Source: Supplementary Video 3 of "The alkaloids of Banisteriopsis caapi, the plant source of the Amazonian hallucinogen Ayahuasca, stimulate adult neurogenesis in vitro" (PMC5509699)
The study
The authors grow free-floating neurospheres from neural stem cells of adult (3-month-old) C57BL/6 mice, taken from two brain regions, the subventricular zone (SVZ) and the hippocampal subgranular zone (SGZ). They test how four β-carboline alkaloids linked to the plant Banisteriopsis caapi (harmol, harmine, harmaline, tetrahydroharmine) affect these cells.

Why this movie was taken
It is the harmine condition of a migration assay; companion videos show untreated (basal) cultures and the other three alkaloids. Single spheres were picked and plated in µ-Slide 8-well plates under differentiation conditions, with alkaloid at 1 µM. Phase contrast, 4× objective, single panel, no fluorescent marker. Images were taken every 60 min, in cultures followed for 48–72 h; the file has 30 frames (played at 5 frames per second), with no printed clock or scale bar, so the exact time span is unsure. Whether this sphere is from SVZ or SGZ is not stated.

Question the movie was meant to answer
What do the sphere and its cells do over time after plating with harmine, and where are cells found relative to the sphere's edge?

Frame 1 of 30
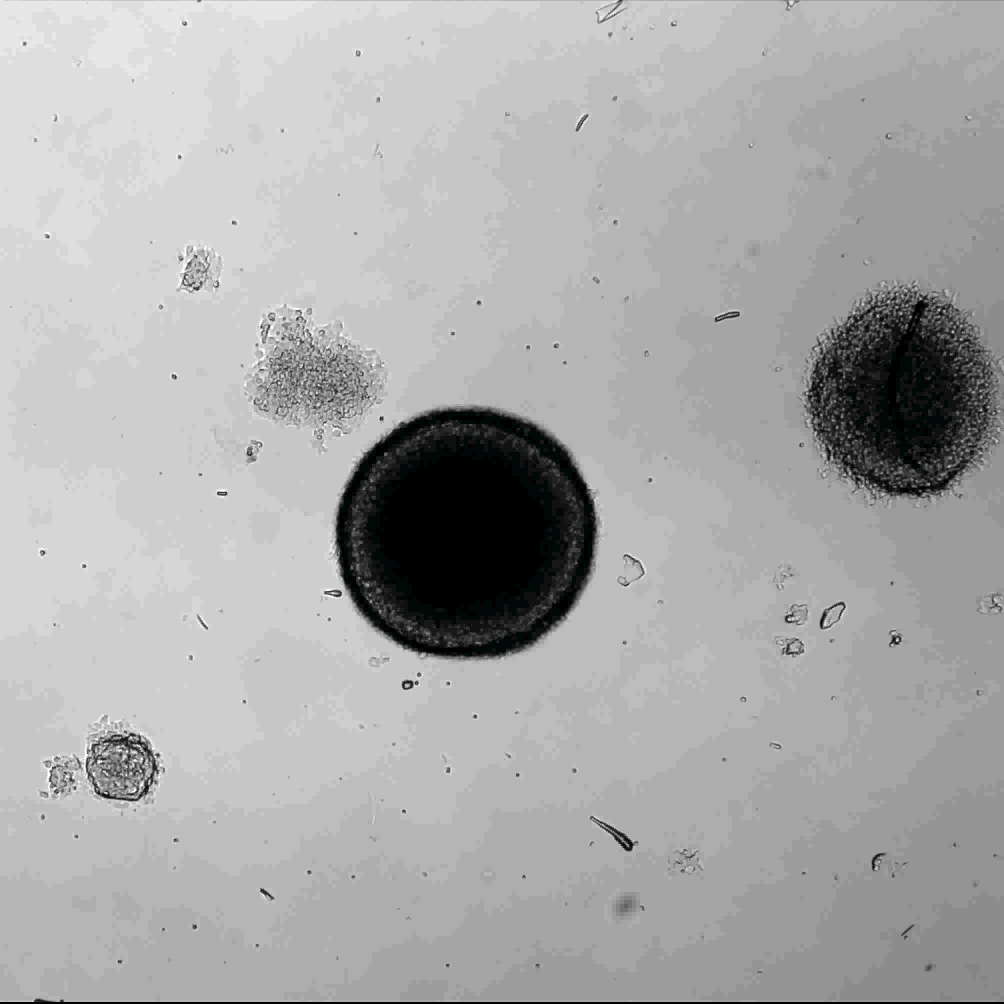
A neurosphere is a free-floating ball of neural stem cells, progenitors and their progeny, held together by cadherin contacts and their own matrix. In growth medium, EGF and FGF2 normally keep the progenitors dividing. On an adhesive surface under differentiation conditions, spheres in other studies attach and release cells that migrate radially outward with a radial glia-like shape, and neurons appear among them later (PMC8915868). This experiment asks how that outgrowth proceeds with 1 µM harmine, an inhibitor of MAO-A and of the kinase DYRK1A (PMC7765920). Harmine's effect itself can be judged only against the untreated movie.

At the start, the central sphere is still compact and has not begun to release cells: its outline is round and smooth, with no processes or migrating cells on the surrounding surface. It is many cell layers thick, so little light crosses its middle; that darkness alone does not show a dead core, though large spheres can develop one. Its neighbours have already begun to attach. The other large sphere has a shaggy rim of cells reaching onto the surface, the cluster beside the central sphere has flattened into a low heap with cells spread at its edge, and even the smallest spheres and clumps carry a fringe of flattened cells. Small aggregates probably settle and flatten sooner because they are only a few layers thick. Cells from several sources will therefore share this surface, so migrants from the central sphere have to be recognised by their continuity with its edge.

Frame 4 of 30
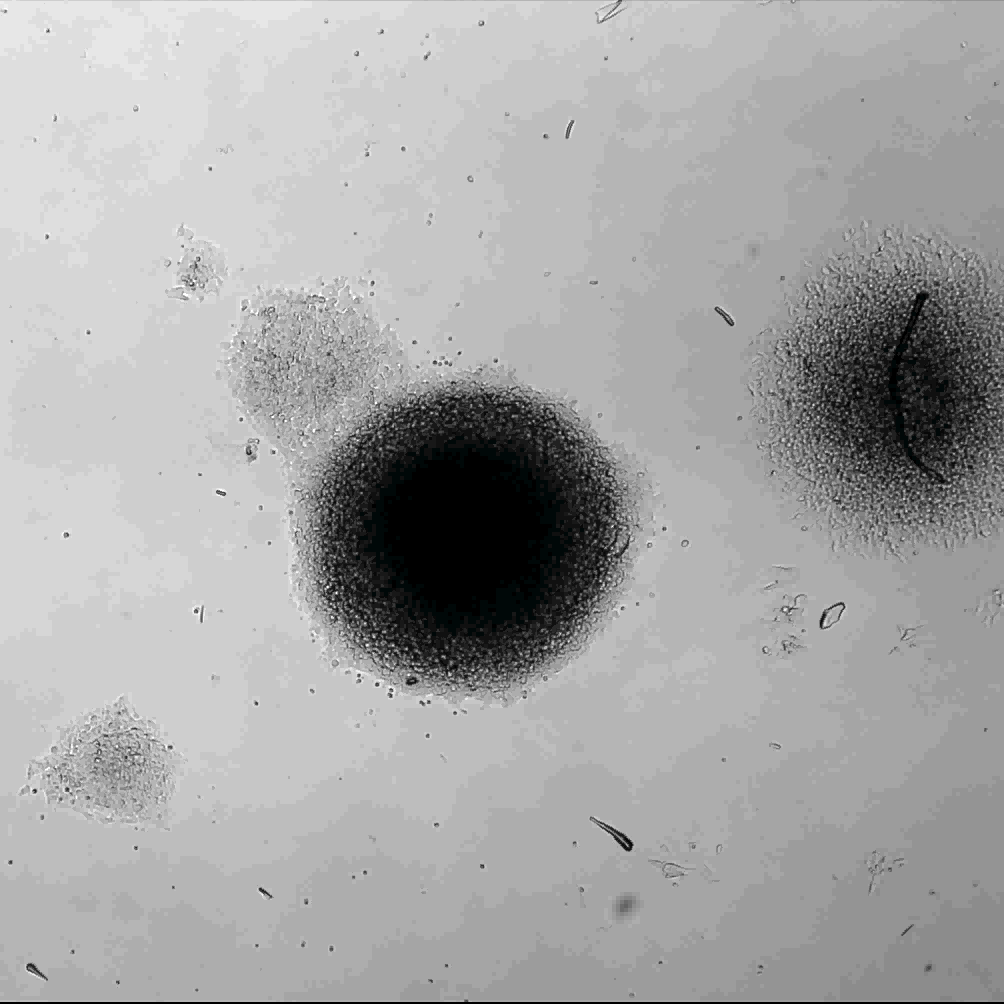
The central sphere has attached and begun to flatten, its outer cells spilling onto the substrate as a continuous skirt. A thin fringe appears first at parts of its base, then extends around it while the steep, dark rim gives way to a granular slope of individual cells. Its width grows by roughly a third in three frames (about 3 h at the stated interval), too fast for division to explain, so cells are probably moving down and out as integrin adhesion to the substrate overcomes cell–cell cohesion. The centre is still too thick to see through. No cell has clearly crawled free; the small round bodies near its edge could be shed cells or debris.

The neighbours are further along. The other large sphere has elongated, radially aligned cells at its margin. The lowest small sphere collapses into a flat island and absorbs the clump beside it. The adjacent cluster spreads thinner and meets the central sphere's skirt, so cells there now have mixed possible origins.

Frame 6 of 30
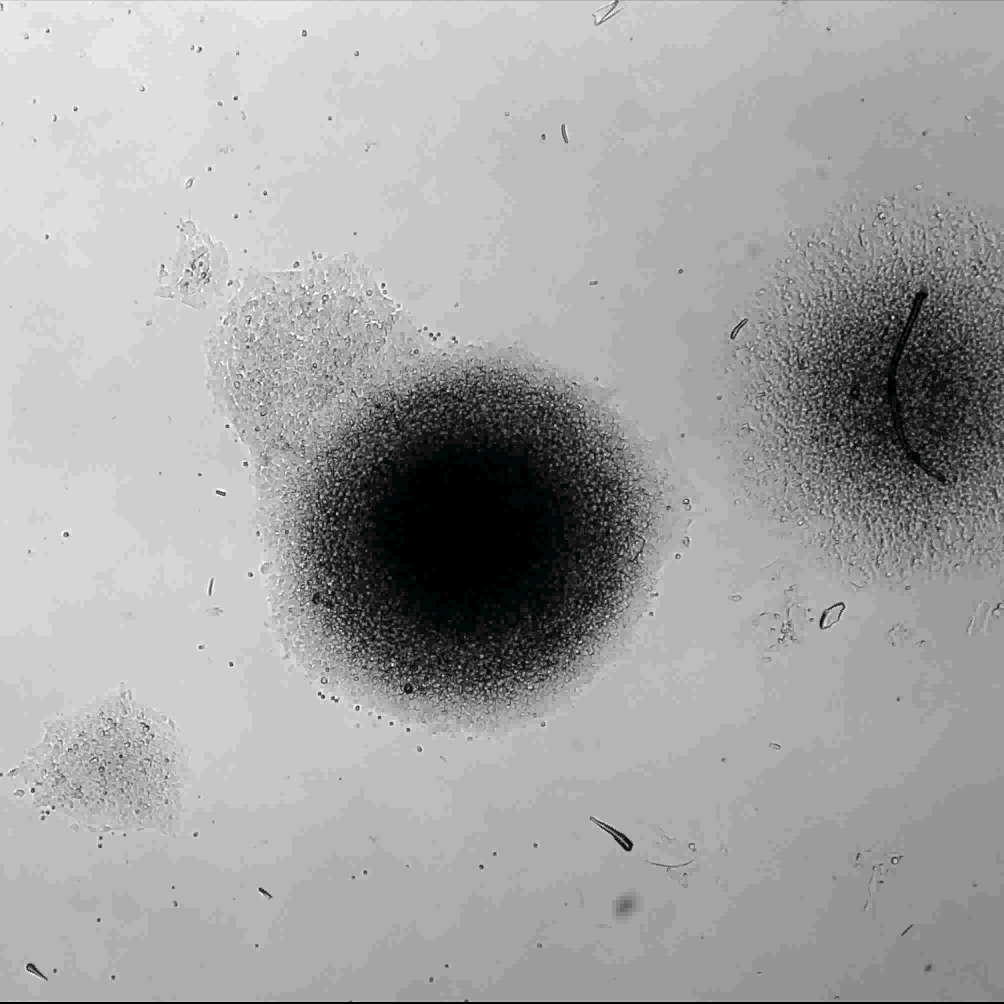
The central sphere keeps spreading as one cohesive sheet, its margin advancing on nearly all sides by about a tenth of the sphere's earlier width in two frames. The opaque core barely shrinks while the granular slope around it widens and thins, so the sheet is probably fed mainly by cells from the outer layers, still joined by cadherins as leading cells pull on the substrate. Cells remain in or next to the sheet, with no clear solitary migrants.

The small round bodies stay lined up just outside the margin and shift outward with it. Cells crawling on their own would be expected to scatter, so these are more likely debris or dead cells pushed by a thin leading lamella.

The adjacent cluster has flattened and broadened its junction with the sphere. Its free edge now bows inward between pointed corners, suggesting contractile actin strung between adhesion sites. The other large sphere's looser, radially textured margin also advances, so outward spreading is shared across this culture.

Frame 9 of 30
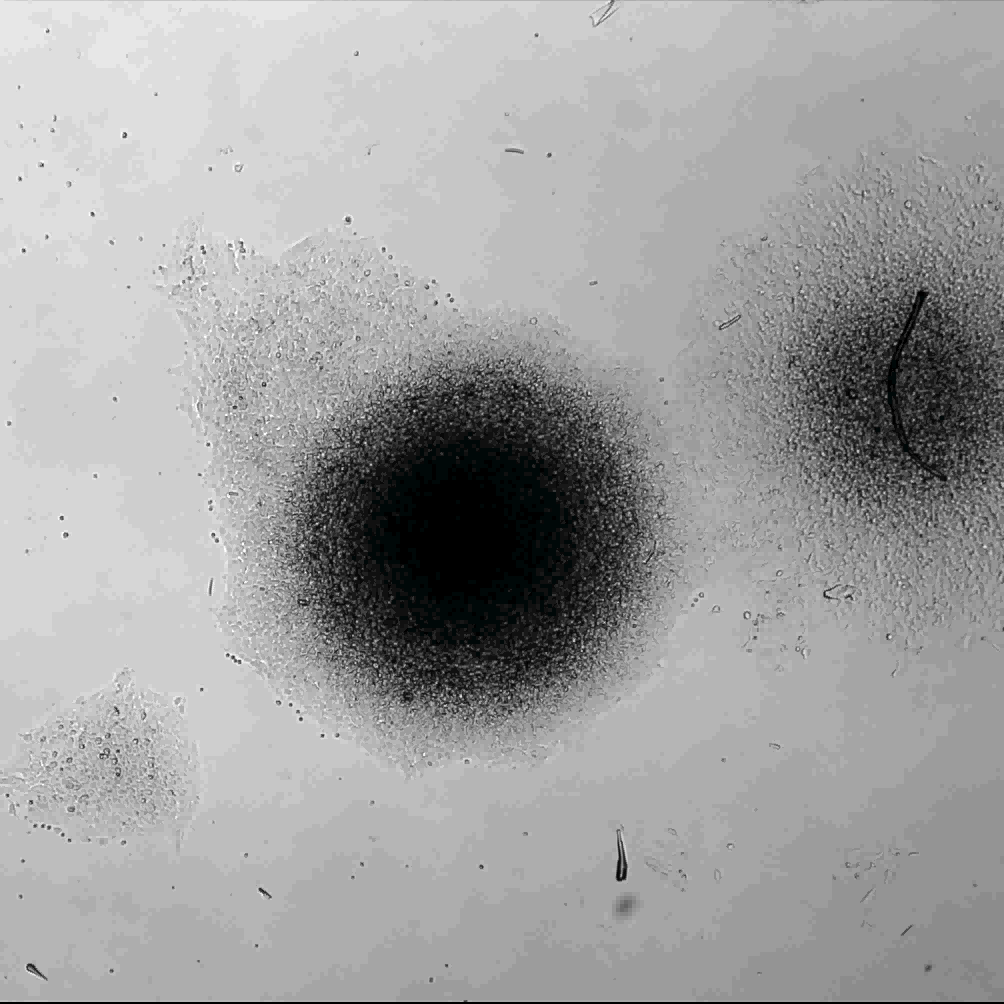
The central sphere keeps feeding a thinning sheet of cells, and that sheet is now fusing with its neighbours. Its dark, multilayered mound hardly widens, while the thin apron around it advances on the free sides by a little over a tenth of the mound's width. Traction at the margin and cells descending from the mound probably both contribute. The core looks nearly unchanged, but so thick a mass would stay opaque even after losing some layers, so this does not show how much its depths have given up.

The adjacent cluster first joins the small island beyond it, then blends with the sphere's apron until no clear boundary remains. The gap toward the other large sphere narrows and, by now, closes over part of its length. Neither sheet visibly recoils there, so the cells probably adhere or intermingle, and their origin can no longer be assigned. Migration from this sphere is best judged at its free lower margin, where the edge has become slightly uneven, perhaps with leader cells, but no clear solitary migrants. The small round bodies still ride just ahead of it, supporting passive displacement.

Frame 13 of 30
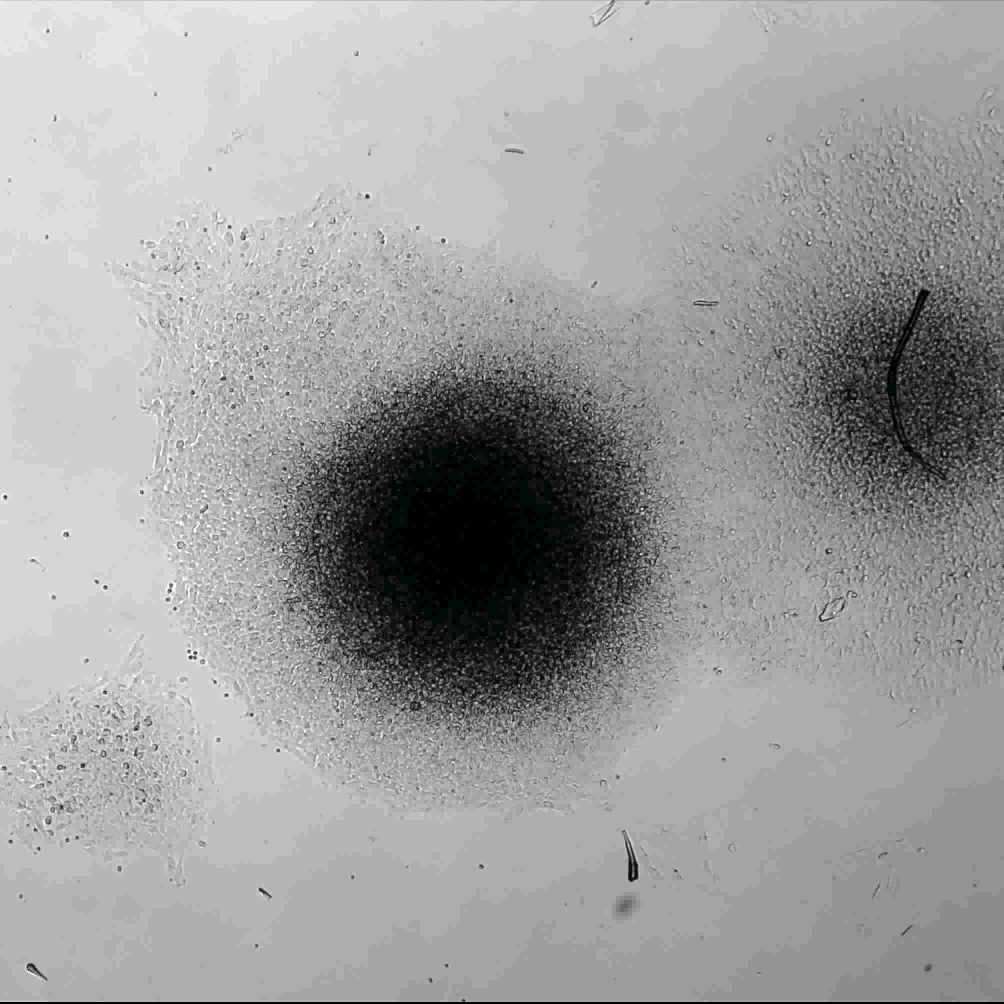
The central sphere's mound has stopped widening while its apron keeps growing. The dark shoulder, which spread until now, holds almost the same width, and the free lower margin advances by about a seventh of the mound's width over four frames, the same hourly pace as before. Cells probably still leave the mound's flanks as fast as others settle into them from above, so that supply to the sheet continues without further slumping. Division may add cells, but none can be resolved here. The core stays opaque.

Cells fill the bridge to the other large sphere, and both its concave corners move outward about as fast as the free margin or somewhat faster. Two sheets feeding the same corner could explain that, as could contractile tension along its curved edge.

On the side away from that sphere, marginal cells stretch along the border, and pointed processes extend at the upper corner. These are probably glial-like or leader cells, though phase contrast cannot identify them. They remain joined to the sheet, without clear solitary migrants. The separate lower island extends processes too, and the gap to the sphere's apron has almost closed.

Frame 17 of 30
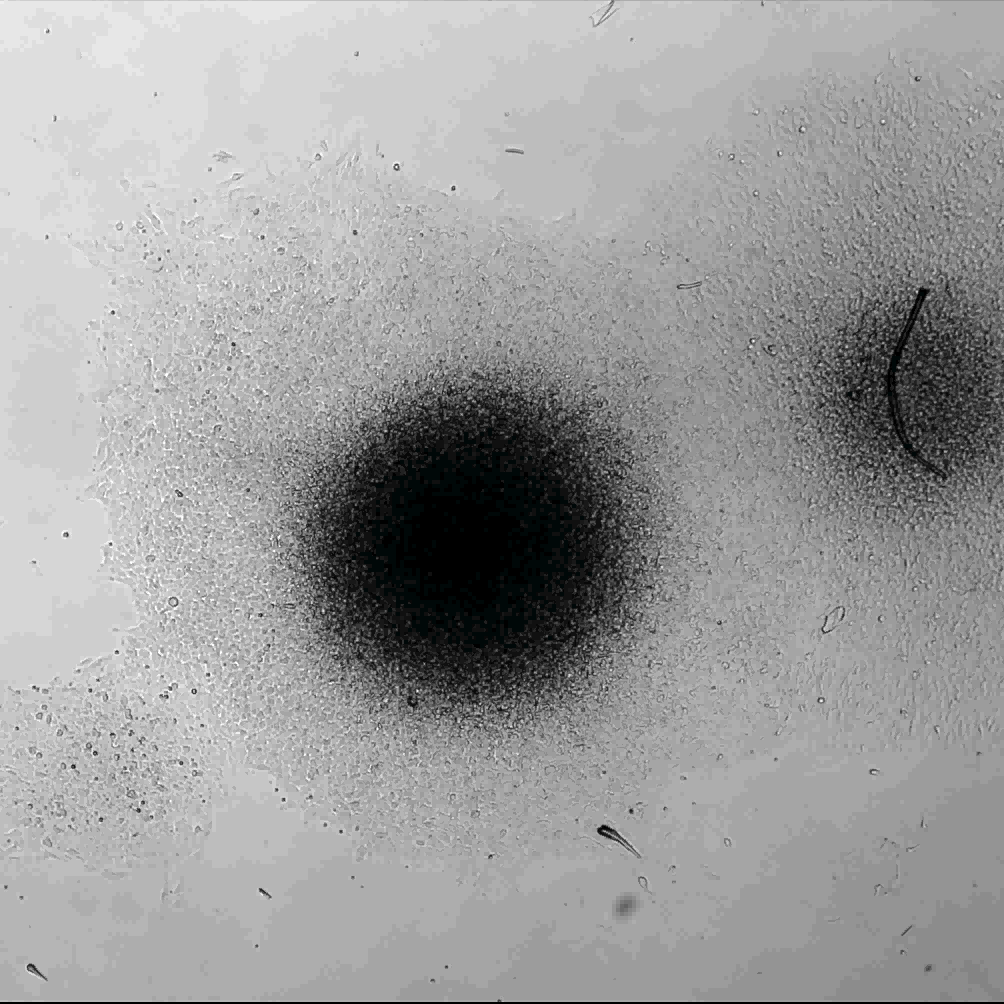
The central sphere's outgrowth keeps advancing collectively while its cells spread into a looser layer. The free lower margin moves out by about a sixth of the mound's width in four frames, so there is no slowdown, and the sides away from the other large sphere advance by a similar or slightly smaller amount. Gaps between apron cells are easier to see, suggesting that area is growing faster than cells arrive or divide. The mound's shoulder now starts to draw in, most clearly on the upper side, as though its flanks give up more cells than they receive. The core stays opaque, which cannot tell whether its deep layers are being drawn on.

The lower island joins the apron, leaving open notches on either side. The bridge's lower corner fills further, and the other sphere's mound shrinks and lightens as it apparently feeds its own sheet.

The outer border is now ragged, and a few cells at the upper edge look barely attached, perhaps early loosening, though debris lies there too. Some round bodies still ride the lower-left edge, but others now lie within the sheet. Pushing by the margin therefore cannot explain them all; cells probably overrun some, or round up or die within the sheet.

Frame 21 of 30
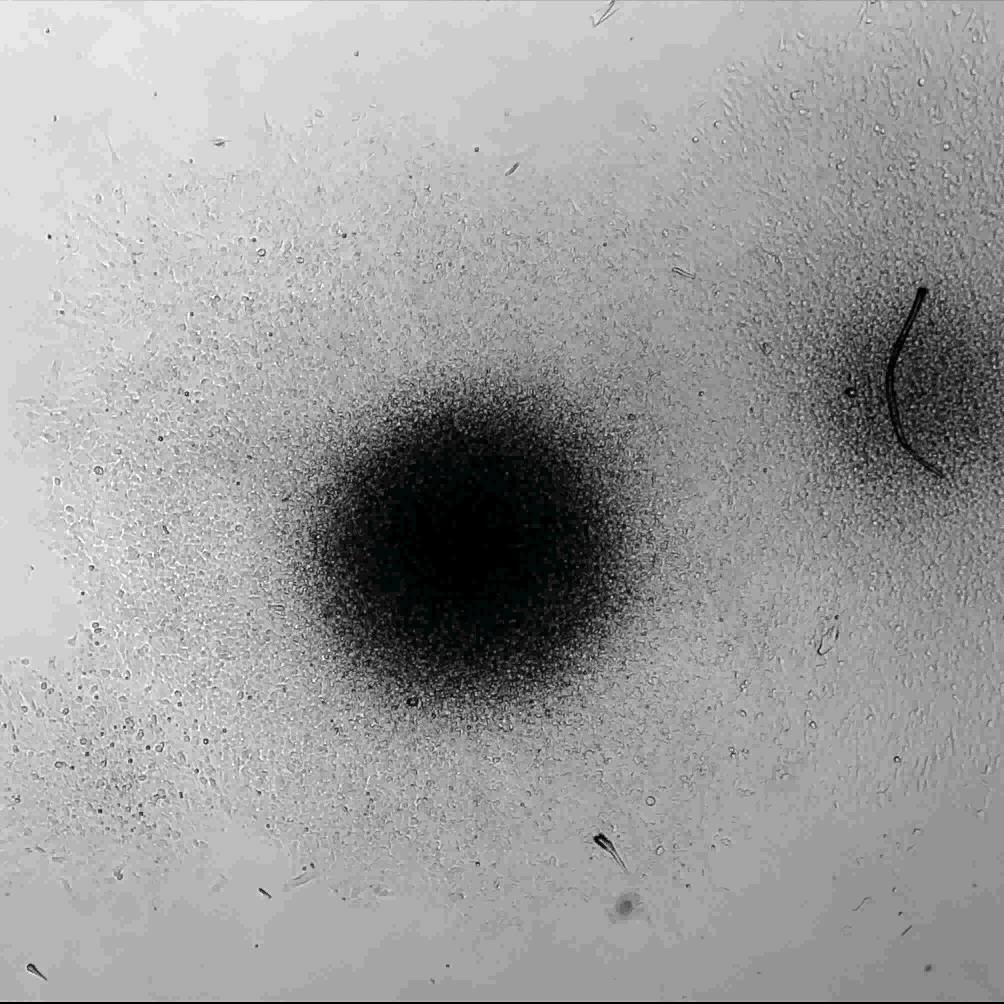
The sphere's cells keep colonising open substrate, and the loosening seen earlier has now reached the border itself. The outer sheet advances by nearly a fifth of the mound's width below and by about a sixth on the side away from the other large sphere, still without slowing. On that side and along the upper border the once sharp margin becomes a diffuse fringe of slender, outward-pointing cells, some apparently separated by bare substrate. This suggests weakening contacts and more individual crawling at the front, although thin, low-contrast processes could still join them.

The concave corner between the two large spheres fills faster than most of the free edge, and the notch below the former lower island nearly closes, consistent with cells entering from both sides; the notch above it narrows but is still wide open. Many round bodies remain clustered in the island as the sheet surrounds them, favouring overrunning or local cell death over pushing there.

The mound's shoulder draws in slightly nearly all round, probably as its outer layers supply the sheet. Its core remains opaque, so how much the deep cells contribute stays unresolved.

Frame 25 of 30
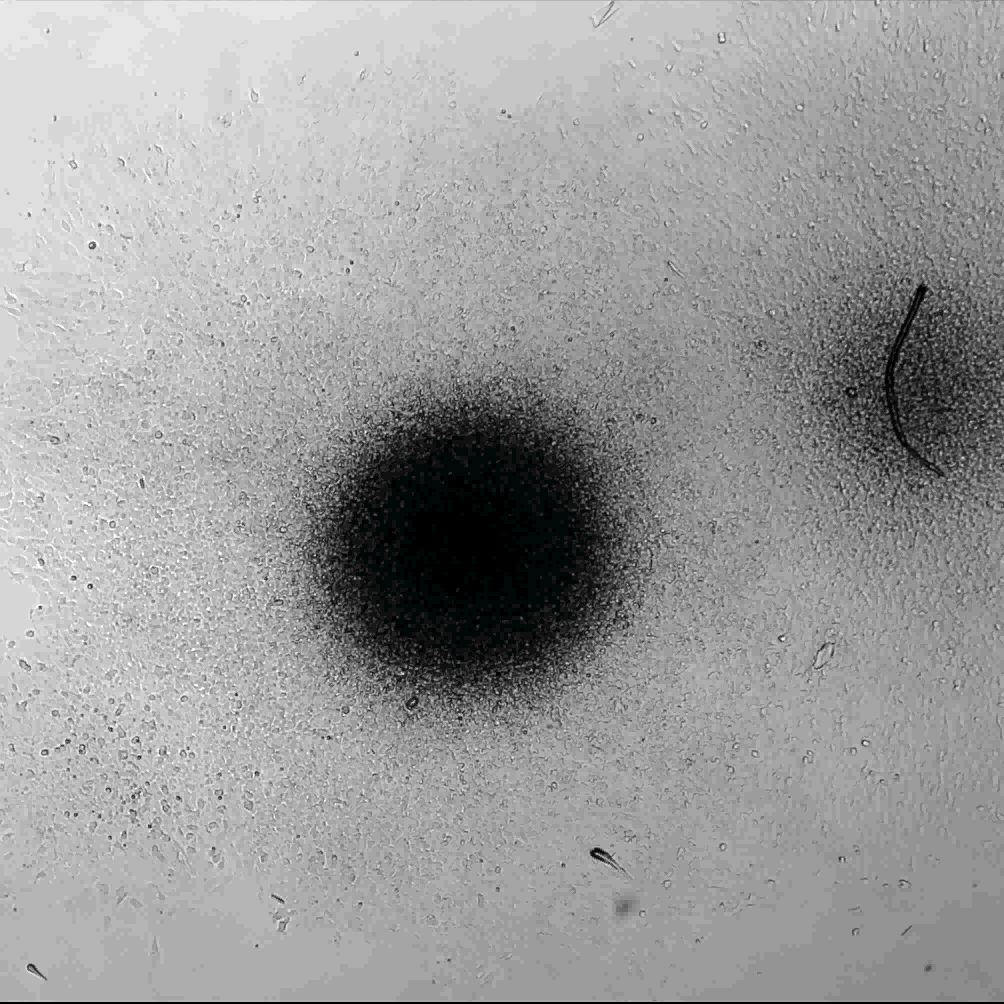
The sphere's outgrowth continues to advance, and its front is now loosening on more sides as cells disperse over the substrate. The upper and lower margins move out by about a sixth of the mound's width, without obvious slowing. Slender cells lie ahead of the dense layer at the upper border, and sparser ones below it, with bare substrate between some of them. Below the former island one spindle-shaped cell now stands well ahead of the front with no visible link to it. This strengthens the case for partly individual crawling, although fine processes may still link many of these cells.

On the side away from the other large sphere, cells already reach the edge of the view along much of their front and fill most of the notch above the island, leaving a small bare pocket, so advance there is becoming unmeasurable. The bridge's lower corner also fills, probably with cells from both spheres.

The mound's shoulder draws in only slightly while its core stays opaque. A small loss from such a thick mound could supply much of this thin layer; cell spreading and perhaps division could supply the rest. Round bodies persist in the island, so local death remains possible, but it does not stop the surrounding cells from advancing.

